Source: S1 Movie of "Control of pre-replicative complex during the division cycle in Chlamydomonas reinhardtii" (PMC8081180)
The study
The authors use temperature-sensitive mutants and fluorescently tagged proteins to study DNA replication control in this single-celled green alga, which grows through a long G1 and then divides several times in quick succession inside the mother cell wall (multiple fission).

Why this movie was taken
It follows MCM4, a subunit of the MCM helicase, in single living cells otherwise wild type for the cell cycle. Cells carrying MCM4-Venus were arrested in G1 by nitrogen deprivation, then moved to agarose pads and imaged at 33 °C with a 63X objective. Left: transmitted-light view. Right: MCM4-Venus (green) and chloroplast autofluorescence (red here), with the chloroplast signal computationally subtracted from the Venus channel. Above: a plot against hours after plating, whose red trace is not explained, and an empty plot. One frame every 3 min; the printed clock runs from 08:00 to 09:57 (h:min). The white bar at lower left has no stated length.

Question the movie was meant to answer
Where is MCM4 in the cell, and do its location and total amount change over the division cycles?

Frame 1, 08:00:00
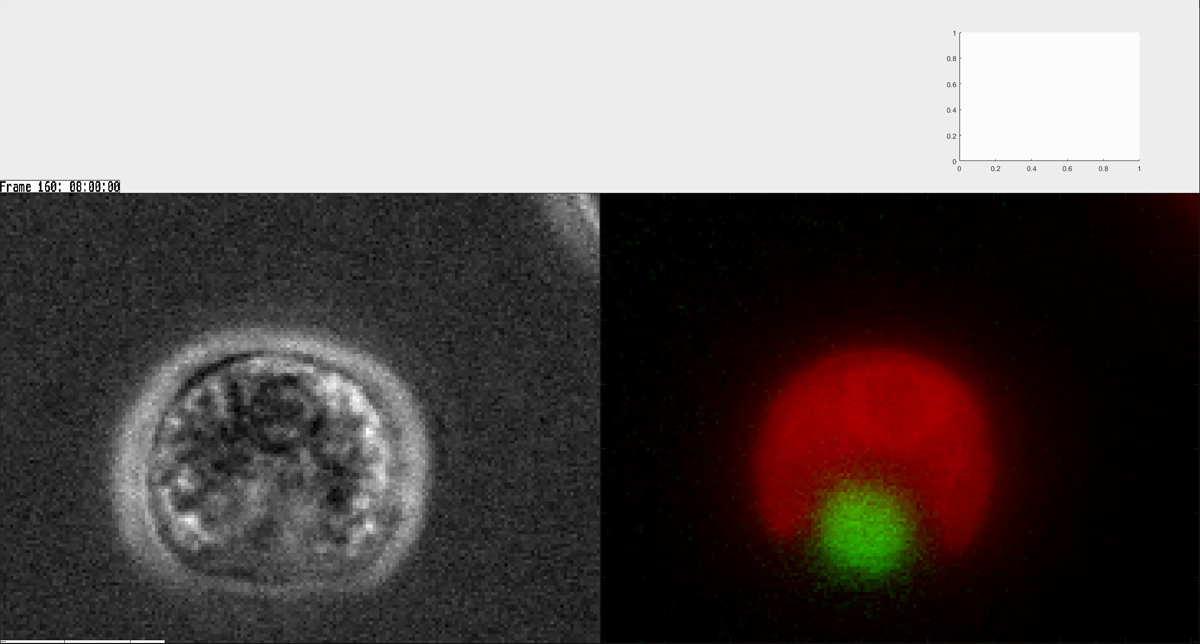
This is a single *Chlamydomonas* cell, still undivided after eight hours of regrowth from nitrogen starvation. Its one large chloroplast forms a cup whose autofluorescence wraps most of the cell. The round body in the base of the cup is probably the pyrenoid, where carbon fixation is concentrated. The nucleus sits in the cytoplasm at the cup's open end, and MCM4-Venus fills a single compact ball there, with little signal elsewhere.

MCM4 is one of six subunits of the MCM2-7 helicase. In other eukaryotes, ORC, CDC6 and CDT1 load it onto origins in G1, and CDK activity then fires the origins and blocks reloading until mitosis is over. Budding yeast does this partly by exporting MCM from the nucleus, whereas in fission yeast and animal cells it stays largely nuclear. Multiple fission makes the problem acute, because this alga must license and replicate its genome several times in rapid succession with almost no G1 between rounds. The movie tests whether MCM4 leaves the nucleus or is lost in each round.

The single nucleus and absence of a cleavage furrow place the cell before its first division, anywhere from late G1 to the brink of mitosis. The diffuse nuclear signal cannot narrow this, because it does not separate loaded helicase from soluble protein.

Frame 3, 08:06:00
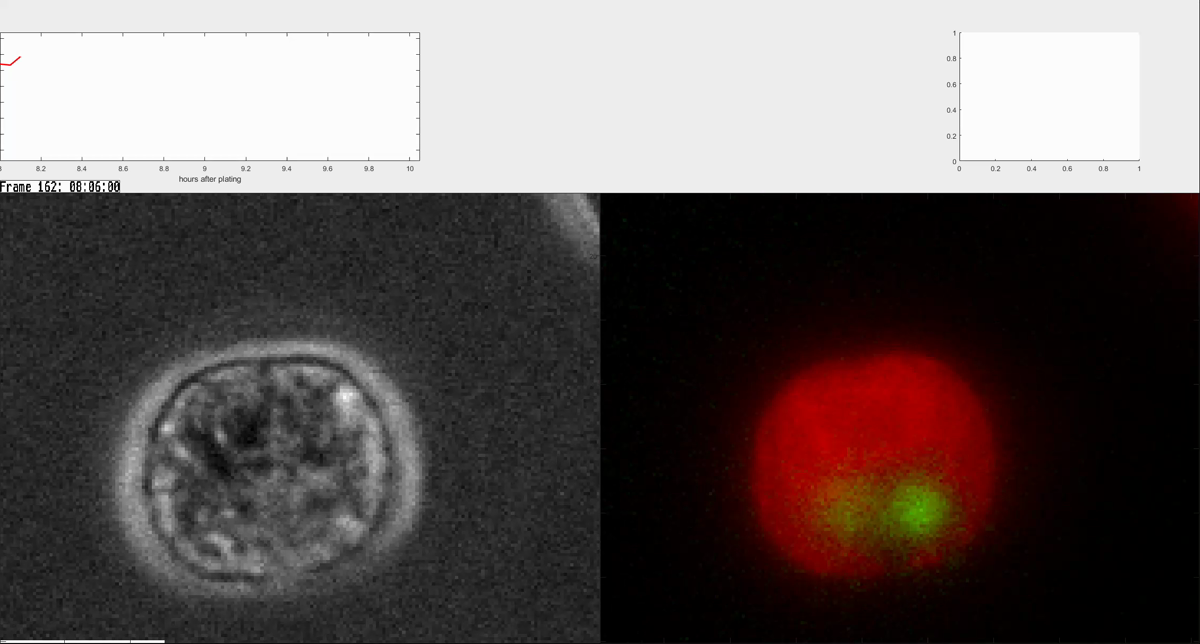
The cell has gone through its first nuclear division in about six minutes, and MCM4 left its compact nuclear store only briefly. At 08:03 the single ball is replaced by a dim, spread-out haze with two faint concentrations. By 08:06 MCM4-Venus is gathering in two side-by-side spots, almost certainly the daughter nuclei. Division this soon means the nucleus had probably finished replicating by 08:00.

The haze probably reflects MCM4 escaping into the cytoplasm as the nuclear barrier opens, then being reimported. In the related alga *Volvox*, the nuclear envelope stays in place in early mitosis but becomes leaky, and proteins even out across it in about 5 minutes (PMC9026201). Summed Venus signal falls to about half at 08:03 and most of it is back by 08:06. Destruction and resynthesis would have to be implausibly fast, so much of the apparent loss is probably haze too thin, too far out of focus or too close to the chloroplast to register. The weaker spot may lie out of focus or be refilling more slowly.

The chloroplast now has a shallow dent opposite the nuclei, possibly the start of cleavage, and its opening is less evident, perhaps because the cell has reoriented. Returning MCM4 would be available for licensing, but loading itself is not visible.

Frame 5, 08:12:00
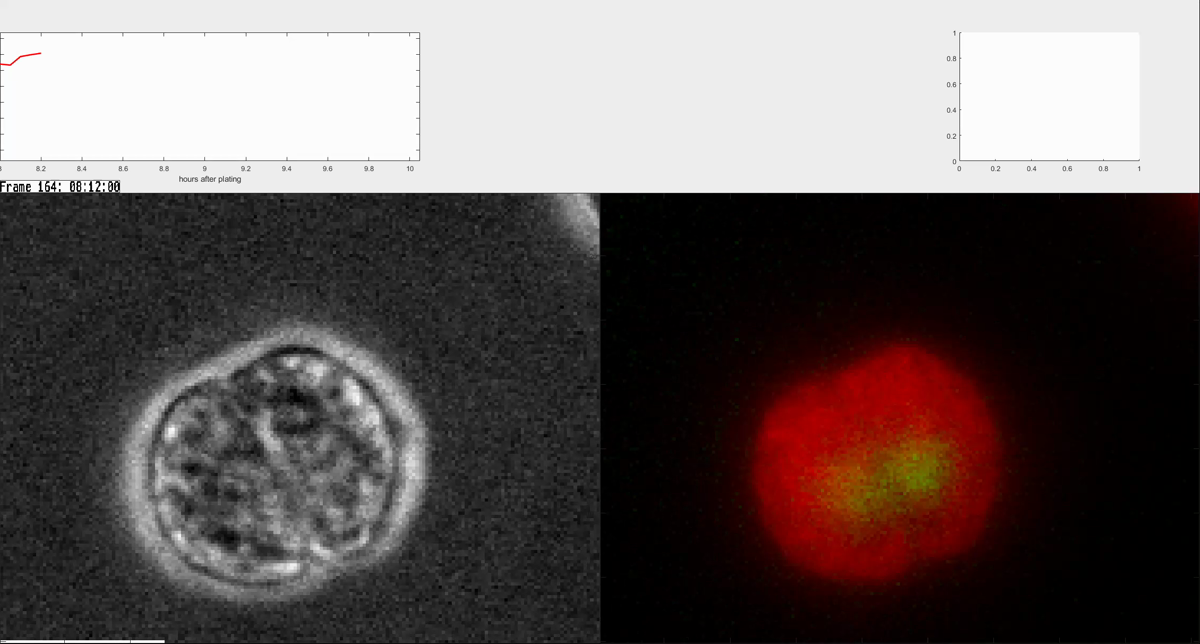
The cell is now cleaving between its two daughter nuclei, so cytokinesis follows mitosis within minutes. At 08:09 one side of the cell flattens. By 08:12 indentations face each other across it, and a bright line runs inward from near one of them, probably the new cleavage plane. The chloroplast is indented at the same places, so it is probably being divided along with the cytoplasm, which supports the earlier reading of its dent as early cleavage. In *Chlamydomonas*, furrow ingression is associated with microtubules of the phycoplast, which are not labelled here.

MCM4-Venus stays in two patches, one on each side of this plane, but they are dimmer, more diffuse and nearer the cell's middle than at 08:06. The nuclei may have moved inward or the cell may have turned, putting them out of focus or behind chloroplast. Partial loss of MCM4 from the nuclei cannot be excluded, but there is no second dispersal as complete as at 08:03.

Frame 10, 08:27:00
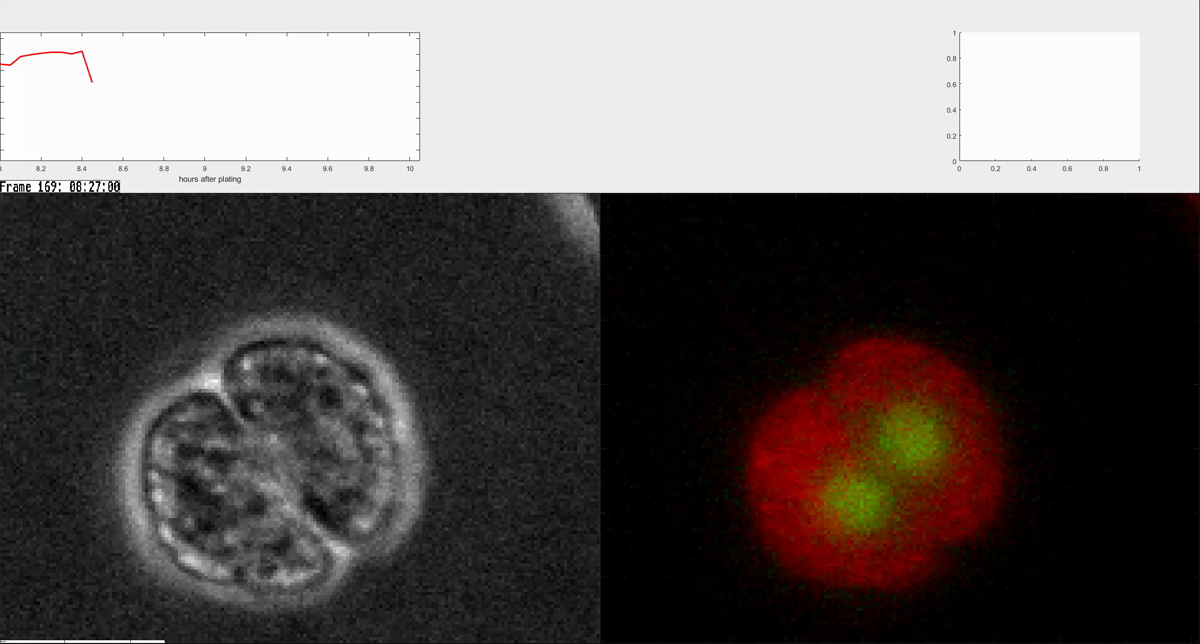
The two daughters are almost separated, and both hold MCM4 in their nuclei while cytokinesis finishes. The furrow cuts in from both sides between 08:15 and 08:24. By 08:27 a cleavage plane can be followed across most of the cell, though its middle is unclear and may not be sealed. The chloroplast is notched along the same plane. The daughters stay pressed together, as expected inside a shared mother wall.

MCM4-Venus is now in two compact, similarly bright nuclei facing each other across the plane. Summed Venus had already returned to about its 08:00 level by 08:24, so the lasting partial loss I allowed for at 08:12 is unlikely; focus, cover by chloroplast or incomplete refilling fits better. No new dispersal appears, so nuclear MCM4 is available throughout this gap between mitoses, when the daughters are probably licensing and replicating DNA.

At 08:27 chloroplast autofluorescence drops by about a quarter, and the unexplained trace drops with it. A neighbouring cell's chloroplast dims in the same frame, so this is weaker illumination or exposure, not chlorophyll loss. The Venus image is corrected using the chloroplast signal, so MCM4's apparent brightening there should not be read as synthesis.

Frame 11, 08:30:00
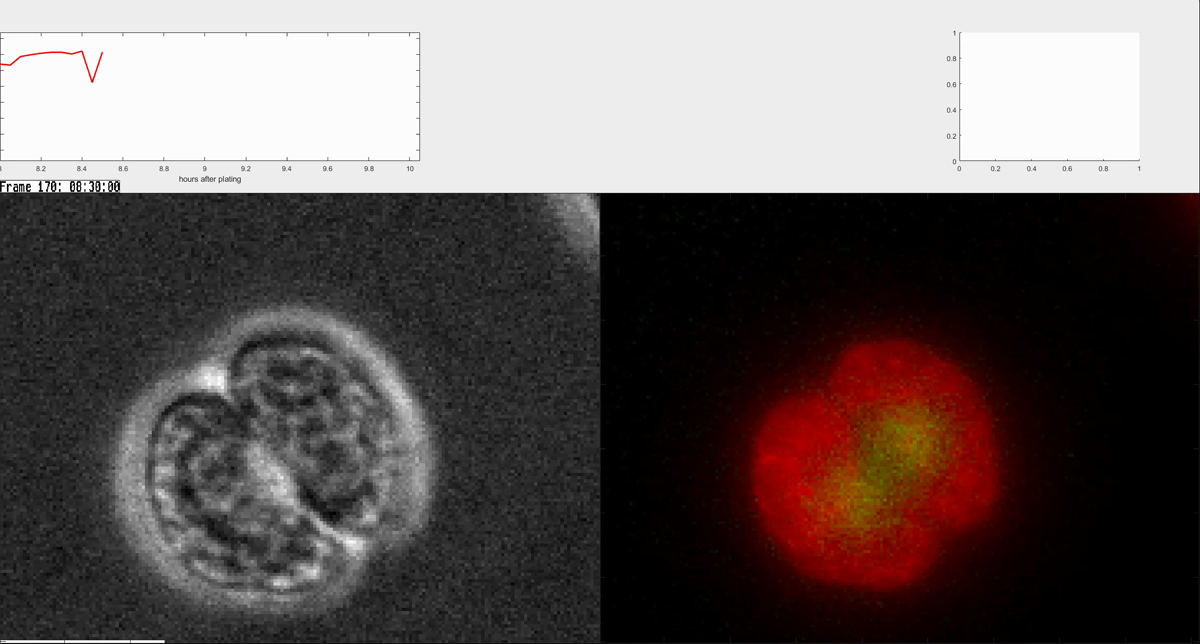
Both daughters most probably still hold MCM4 in their nuclei, although each compact ball of 08:27 now looks like a broader, dimmer patch with haze in the chloroplast-poor cytoplasm between them. The 08:27 image is a poor reference, because chloroplast autofluorescence and the unexplained trace have just rebounded from their dip. Against 08:24, each nucleus is about a fifth dimmer at its centre, but summed Venus is almost unchanged. At 08:03, by contrast, both the peak and the sum fell by half. Softening without loss fits a focus change, and the transmitted-light texture and halo also change.

A second, synchronous mitosis with MCM4 just starting to escape is the alternative, and 27 minutes after the first dispersal would be a plausible interval, because each round of multiple fission takes about 30 minutes (PMC9448001). It would mean both daughters had already replicated their DNA. The two remaining concentrations weigh against it. Four compact spots soon would favour mitosis; the same two would favour focus.

The cleavage plane stays in place, with no new furrow in either daughter.

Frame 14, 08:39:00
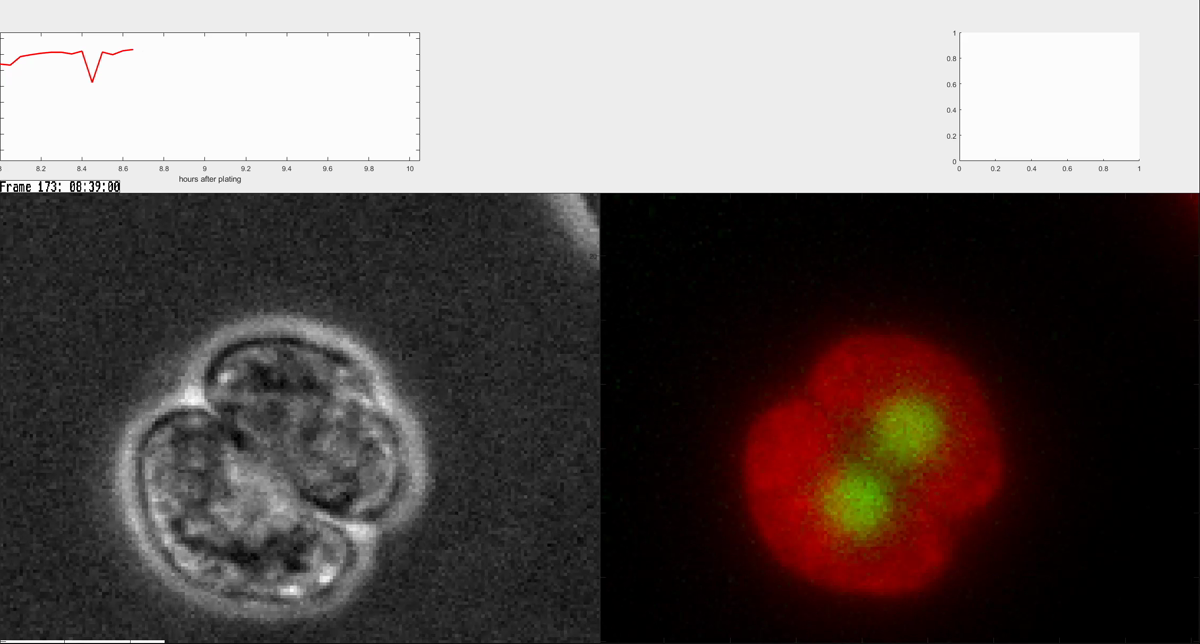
Both daughters hold MCM4 in one compact nucleus each and remain between mitoses. The hazy patches of 08:30 sharpen through 08:33 and 08:36 into two well-defined balls by 08:39, with less signal between them. By the test set earlier, the same two spots mean a focus change at 08:30, not a second mitosis, so MCM4 stayed nuclear.

The summed Venus signal is also about 40% higher than at 08:24, which refocusing alone would not readily give. MCM4 is reported to accumulate as cells enter their division phase (PMC9448001), so some net gain is possible. The nuclei also lie less over chloroplast than before, which would raise the corrected signal, so this is not proof of synthesis.

The daughter farther from the chloroplast-rich bulk flattens along its outer side by 08:36, and by 08:39 its outline has a shallow notch there. Its nucleus is still single and bright, and cleavage followed nuclear division last time, so rounding or turning inside the mother wall is likelier than a furrow. The other daughter shows no clear equivalent.

The nuclei remain available for licensing or replication, but neither is visible here. Chloroplast autofluorescence and the unexplained trace are steady, so the 08:27 dip was transient.

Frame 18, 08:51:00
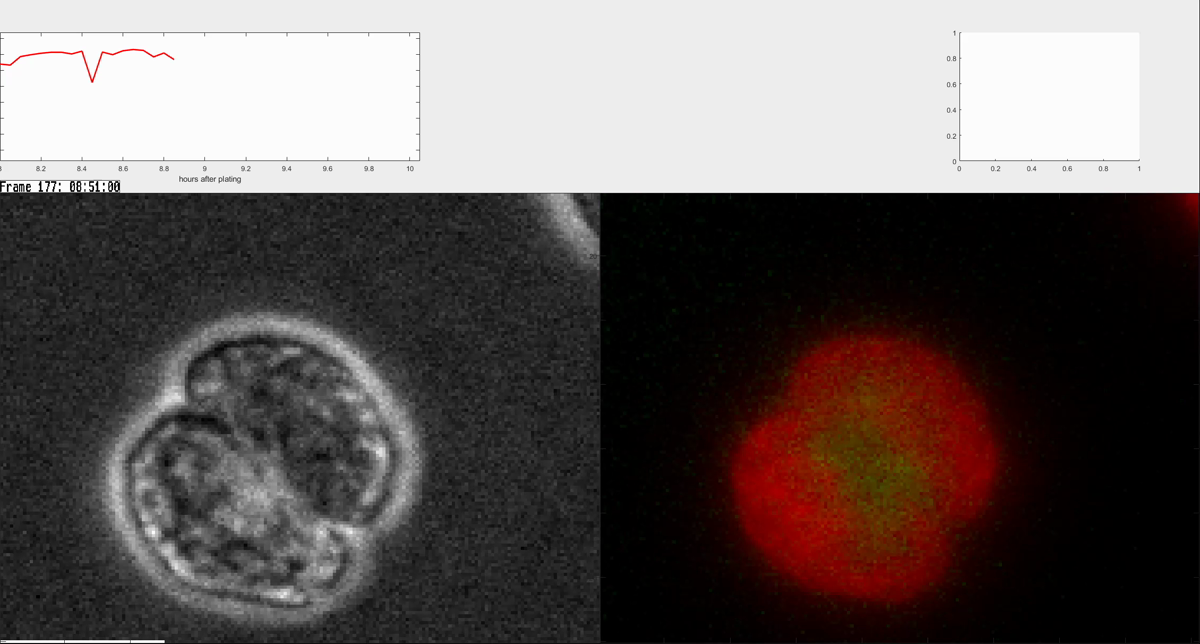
Both daughters are probably now entering the second mitosis, releasing MCM4 from their nuclei together, about 48 minutes after the first dispersal. Both nuclei are still compact and bright at 08:45. By 08:48 both have broadened and dimmed and lie closer together, and by 08:51 only a dim haze remains across the chloroplast-poor middle of the pair, much as at 08:03. From 08:45 to 08:51 the peak of MCM4-Venus falls by about 60% and its spread almost doubles, but the summed signal falls only by about a quarter. That is what release from the nucleus predicts, rather than wholesale destruction, though some loss cannot be excluded. Chloroplast autofluorescence dips by only a few per cent, so a general loss of light does not explain this. Compact spots returning within minutes would favour release and reimport.

The notch in one daughter's outer edge has smoothed out, so it was probably shape change or rotation. Neither daughter has a clear new furrow, as expected if cleavage follows mitosis. If this is mitosis, the intervening 48 minutes accommodated relicensing and a full round of replication.

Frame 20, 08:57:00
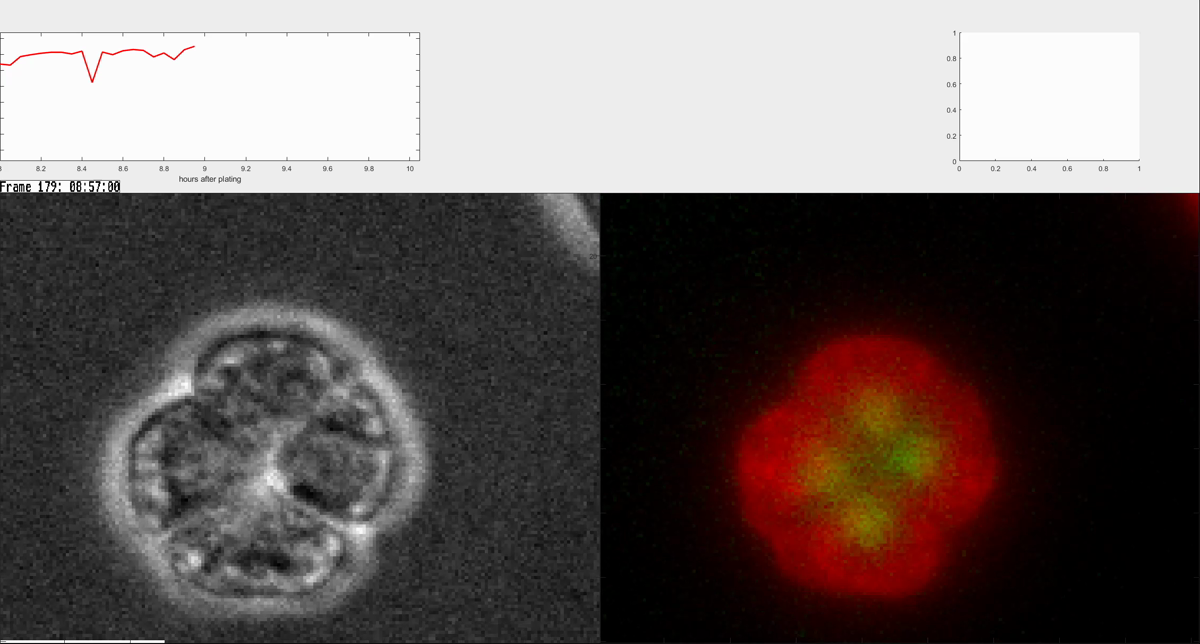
The second mitosis is confirmed: both daughters have divided their nuclei in step, and MCM4 is back in four nuclei within about three minutes of the haze. At 08:54 MCM4-Venus already gathers in four patches near the centre of the pair, two bright and two weaker, and by 08:57 they have moved apart, one per prospective cell. Summed Venus is back to about 95% of its 08:45 level by 08:54. Such rapid recovery fits release and reimport far better than wholesale destruction and resynthesis, though partial turnover cannot be excluded. The patches differ in brightness, probably through focus or uneven refilling.

Cleavage follows at once. By 08:57 new planes cross both daughters, roughly perpendicular to the first, and the chloroplast outline has four lobes, so each plastid is probably being partitioned too. The planes meet near the centre, where a bright line first showed at 08:54, but may not be sealed.

The two dispersals are about 48 minutes apart, longer than the roughly 30 minutes usually given for each round (PMC9448001), and MCM4 was nuclear for most of that time.

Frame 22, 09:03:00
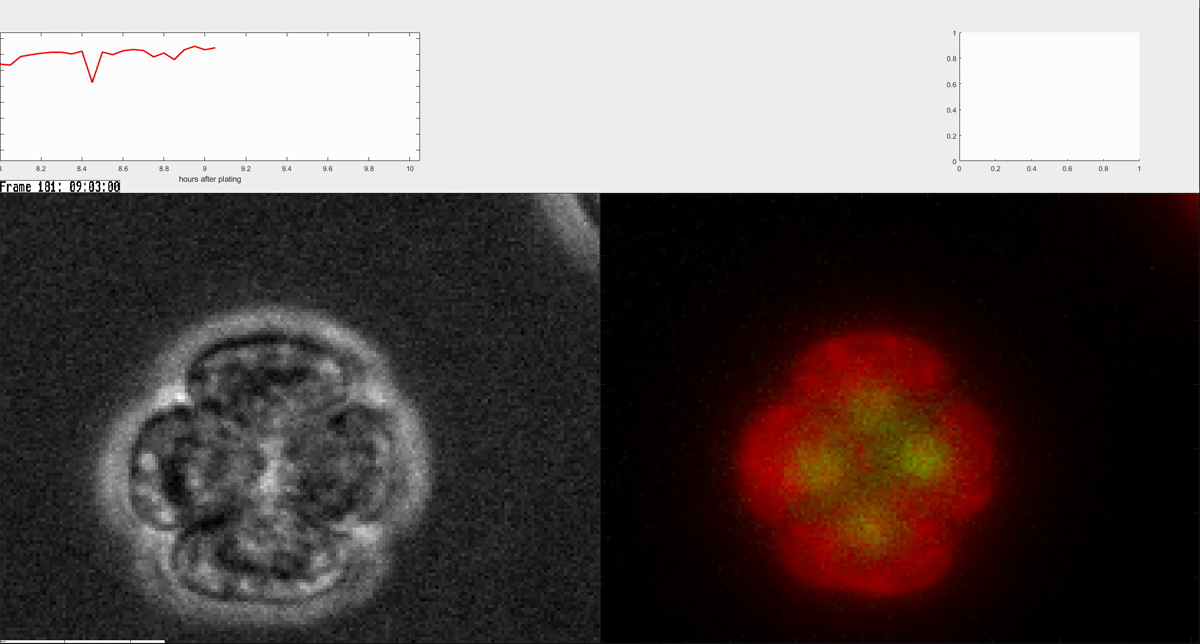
The four daughters are now finishing their second cytokinesis while MCM4 stays in their nuclei, repeating the sequence seen after the first mitosis. The boundary between two neighbours that was still smooth on the outside at 08:57 becomes notched by 09:00. By 09:03 the outline has four distinct lobes, with chloroplast autofluorescence more deeply indented between them, so the plastids are being separated along with the cytoplasm. The bright zone where the daughters meet lengthens into a short line between two opposite cells, perhaps as their surfaces settle against each other. Whether the planes are sealed there is unclear.

MCM4-Venus remains in four patches. One weak patch becomes better defined while others soften, which could be uneven refilling or small focus differences. Faint signal between some patches may be cytoplasmic MCM4 or out-of-focus light. With no renewed dispersal, helicase is available to all four nuclei for relicensing, if another round follows; licensing itself is not visible.

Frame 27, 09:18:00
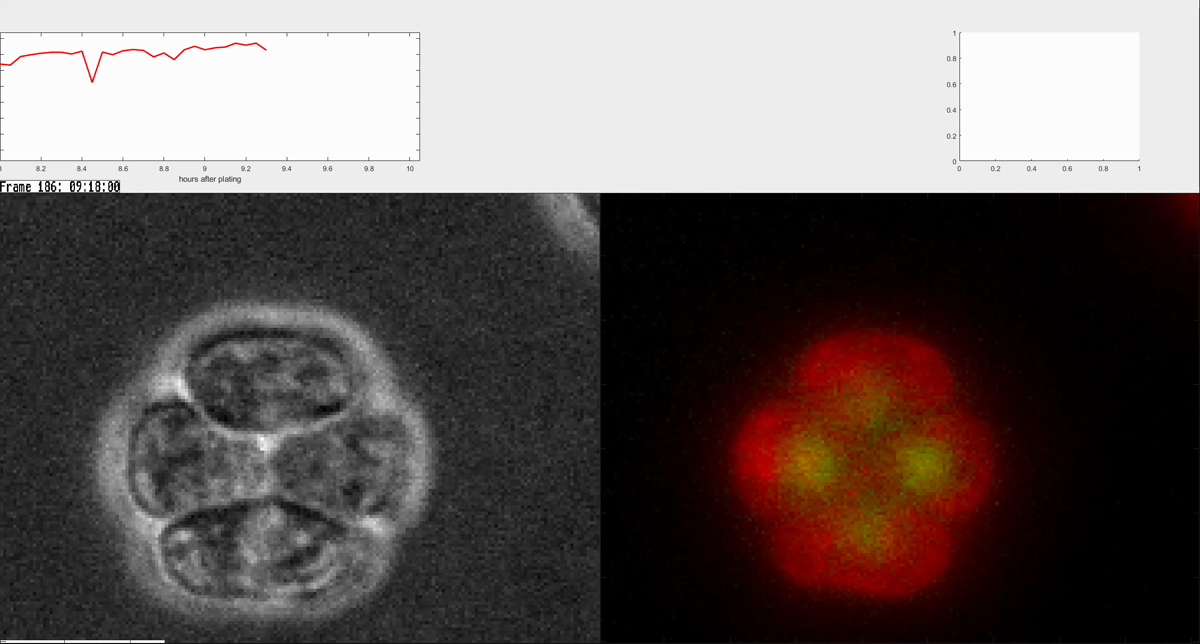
The four daughters have largely completed their second cytokinesis, and all still hold MCM4 in their nuclei. Between 09:06 and 09:12 the ragged contacts at the centre become smooth, continuous boundaries. Two opposite cells now meet along a short wall-like contact that keeps the other two apart in this plane. The bright spot at one end is probably a small gap where three cells meet. The boundaries look sealed, though membrane fusion itself cannot be seen.

MCM4-Venus is compact and bright in the two cells that touch, but broader and weaker in the other two. Those nuclei probably lie at a different depth, since the weak patches sharpen and soften between frames without dispersing. In one of these cells a pale round body coincides with the MCM4 patch, so it is probably the nucleus rather than a pyrenoid.

No third mitosis is visible 27 minutes after the last dispersal. After the first, the daughters kept MCM4 nuclear for about 48 minutes, so these cells could be replicating again or could have stopped dividing.

